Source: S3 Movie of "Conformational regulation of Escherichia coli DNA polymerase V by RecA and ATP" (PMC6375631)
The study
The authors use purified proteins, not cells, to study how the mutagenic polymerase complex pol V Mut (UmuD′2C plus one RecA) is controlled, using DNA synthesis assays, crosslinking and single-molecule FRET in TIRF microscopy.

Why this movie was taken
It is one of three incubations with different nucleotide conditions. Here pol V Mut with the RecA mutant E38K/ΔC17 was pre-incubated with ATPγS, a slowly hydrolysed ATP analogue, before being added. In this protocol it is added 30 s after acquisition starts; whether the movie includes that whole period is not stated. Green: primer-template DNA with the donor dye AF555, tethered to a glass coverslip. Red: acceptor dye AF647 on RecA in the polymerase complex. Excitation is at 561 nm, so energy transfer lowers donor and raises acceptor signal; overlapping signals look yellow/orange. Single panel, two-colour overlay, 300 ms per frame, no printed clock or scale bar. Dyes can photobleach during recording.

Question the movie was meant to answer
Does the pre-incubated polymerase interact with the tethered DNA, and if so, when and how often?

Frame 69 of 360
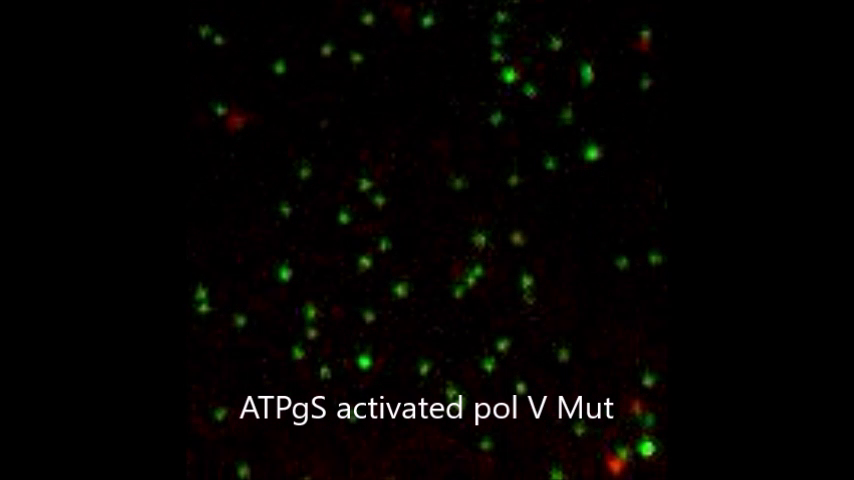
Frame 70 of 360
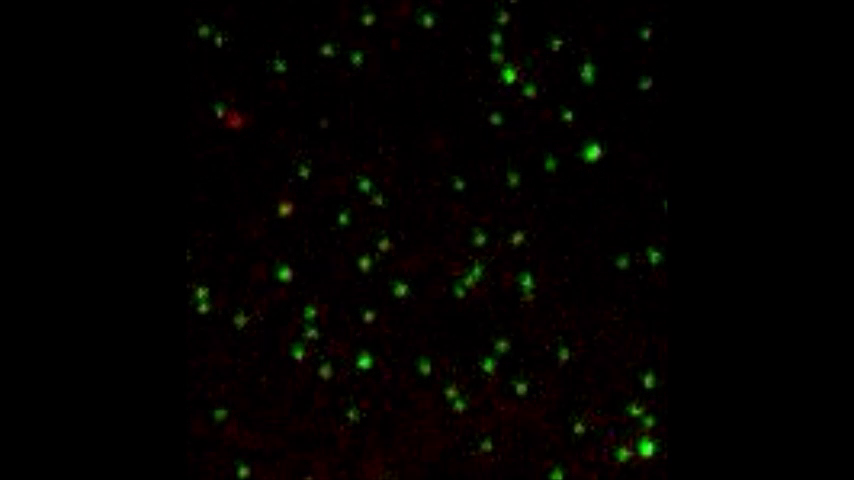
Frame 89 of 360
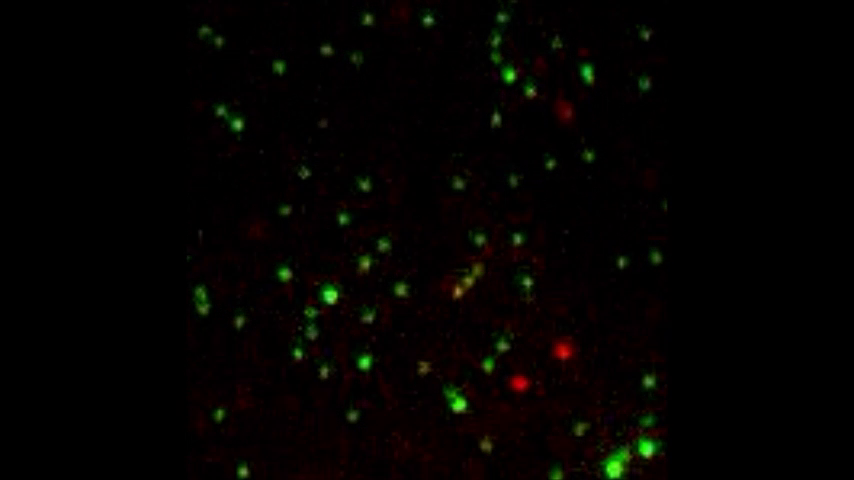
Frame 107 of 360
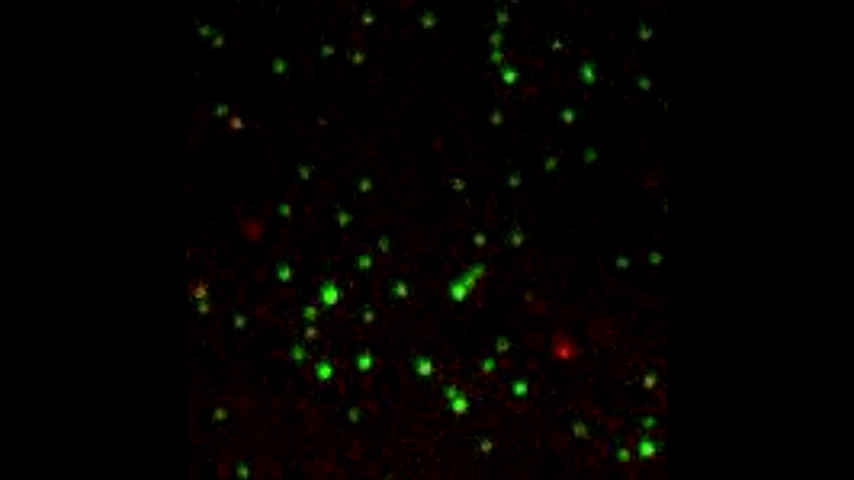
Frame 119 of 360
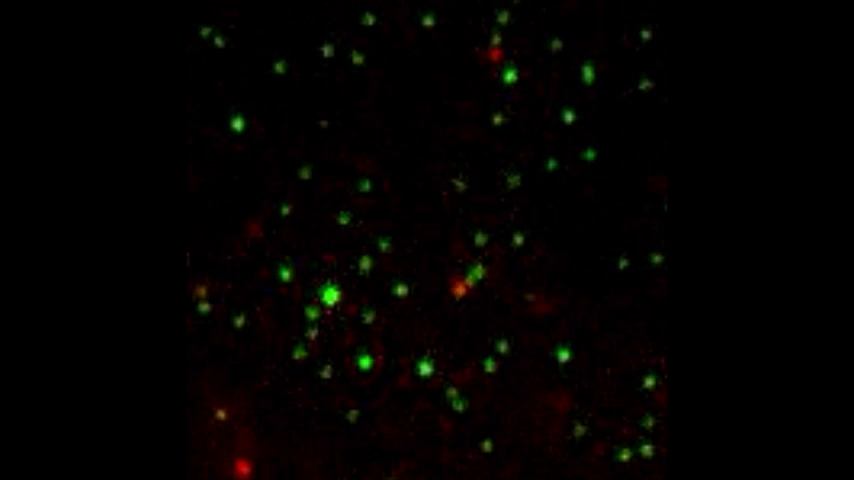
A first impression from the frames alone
AF555 on the DNA brightens about 2-4 fold when pol V Mut engages, before and after energy transfer. Seen: donors at many sites step to a level well above their free level shortly before swapping to AF647 emission, and most return from transfer at that raised level before later falling to the free level. My earlier count was 25 of 77 sites, 21 of which also transfer, against 1 of 92 in the companion movie without ATPγS. Energy transfer can only dim a donor, so a second process is needed. Inference: nearby protein restricts AF555 and enhances its fluorescence, so the donor reports polymerase contact independently of RecA position. The background describes only donor loss with acceptor gain, so this is a second binding readout that a transfer-only analysis would miss.

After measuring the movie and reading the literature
DNA dye brightens while the mutagenic polymerase engages
When the mutagenic bacterial polymerase engages a DNA molecule, the dye on that DNA often glows about two to three times brighter, more often just after than before energy passes to the dye on the protein; this looks like a known dye response to nearby protein, which the paper's traces show only faintly and its text does not discuss.

The mechanism cannot be tested here: no dye lifetime, no direct excitation of the red dye, no unlabelled-protein control. What follows separates what is seen from what is inferred.

Seen. The DNA carries a green dye and the polymerase a red one; the paper reads binding as green falling while red rises. In this movie green also climbs. Of 67 usable sites, 26 rise to a median of about 2.3 times their starting level, and none does so before frame 45. The count barely depends on threshold: 22 of 67 at twofold, against 1 of 82 without ATPγS. All 22 sites with strictly scored transfer brighten, but if any red burst counts the figure is 19 of 22. Bright runs lie beside transfer more often than shuffled records allow (29 of 55, against means of 12 and 4), yet 26 do not.

The order needs correcting. Before transfer the donor is usually at its ordinary level (25 of 39 episodes) and afterwards raised (23 of 39); it is bright beforehand in 12. Five of 22 sites go bright, red, bright. Many bright periods end in donor darkness (9 sites), not at the ordinary level. Where ATPγS is added midway, 12 sites exceed twofold afterwards against 2 before, but at a looser cut that fluctuating field separates poorly. Saturation and contrast leave the exact fold uncertain.

Inferred. The best explanation is protein-induced fluorescence enhancement. AF555 sits about five base pairs inside the duplex from the primer end (from the sequence), where a bound polymerase should crowd it. Alexa555 is already known to brighten when T7 DNA polymerase binds, and donor brightness plus transfer is an established pair of readouts (PMC5027553). Photoblueing of the red dye fits the common red-then-bright order, but not the six sites bright before first transfer or the later deep quenching. Which subunit acts is unknown.

The paper does not discuss it. Fig 7 traces show smaller rises without comment; Figs 8-10 add nothing.

What is left as new is pol V Mut as a further case, and a possible bias. Strict transfer averages 2.7 s (39 runs) while transfer plus brightness averages 12.4 s (45 runs), so the published 6.1 s residence could reflect visible transfer more than binding. That rests on one compressed movie and on brightness meaning continuous occupancy, which is untested.

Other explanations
1) Display or drift artefact: steps are site-specific, absent before enzyme and in S1, stable across thresholds; about 3% as sole cause, though fold size is affected.
2) AF647 photoblueing adding a green emitter: fits red-then-bright, the commonest order. Against: 6 of 22 sites are bright before first transfer, 5 cycle, and donor falls to about 8% in later transfer (site 59 frame 204), when a separate emitter should persist. It could still contribute at sites showing only red-then-bright. About 6%.
3) A second labelled DNA at the spot: free DNA was washed off and both donors would have to be quenched together. About 2%.
4) Relief of a dye-DNA quenched state by distortion of the DNA, rather than crowding by protein: also needs the bound complex; intensity cannot separate it. About 9% (related abstracts PMC6506533, PMC6265455).
5) Which component brightens the dye (UmuD'2C, RecA or a second protein): untested; S1 only says the complex without ATPγS does not do it.

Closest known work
Nearest, PMC5027553 (opened at passages): PIFE-FRET. Alexa555 brightens when T7 DNA polymerase gp5/trx binds DNA; maximum about 2.7-fold for Cy3 with BamHI; donor brightness used as a second readout beside FRET. Same dye, a DNA polymerase, same two-readout idea. Different: unlabelled protein, both dyes on DNA. Left as new: the effect with pol V Mut and acceptor-labelled RecA, and its ATPγS dependence.
PMC4786781 (opened at passages): Cy3-DNA up to fivefold brighter with Spo0J in TIRF, TMR <1.5-fold; no polymerase, no FRET.
PMC8147279 (opened, word search only): later pol V Mut paper, no match for smFRET, AF555, Alexa, donor, PIFE.
PMC6506533, PMC5180085, PMC4001326: abstracts only.

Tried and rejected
'All transfer sites brighten' holds only under the strict criterion; loosened, it is 19 of 22. 'Brightens shortly before transfer' as the general order was rejected (12 of 39 episodes; 6 of 22 sites). Captions gave false bright runs. S1 stage/focus jump at frames 40-48: analysis started later. S2 synchronous rises at frames 32-41 and 75-84 are field-wide fluctuation. Spot width as an offset test is confounded by saturation. No repeated frames. A first script ran out of memory.

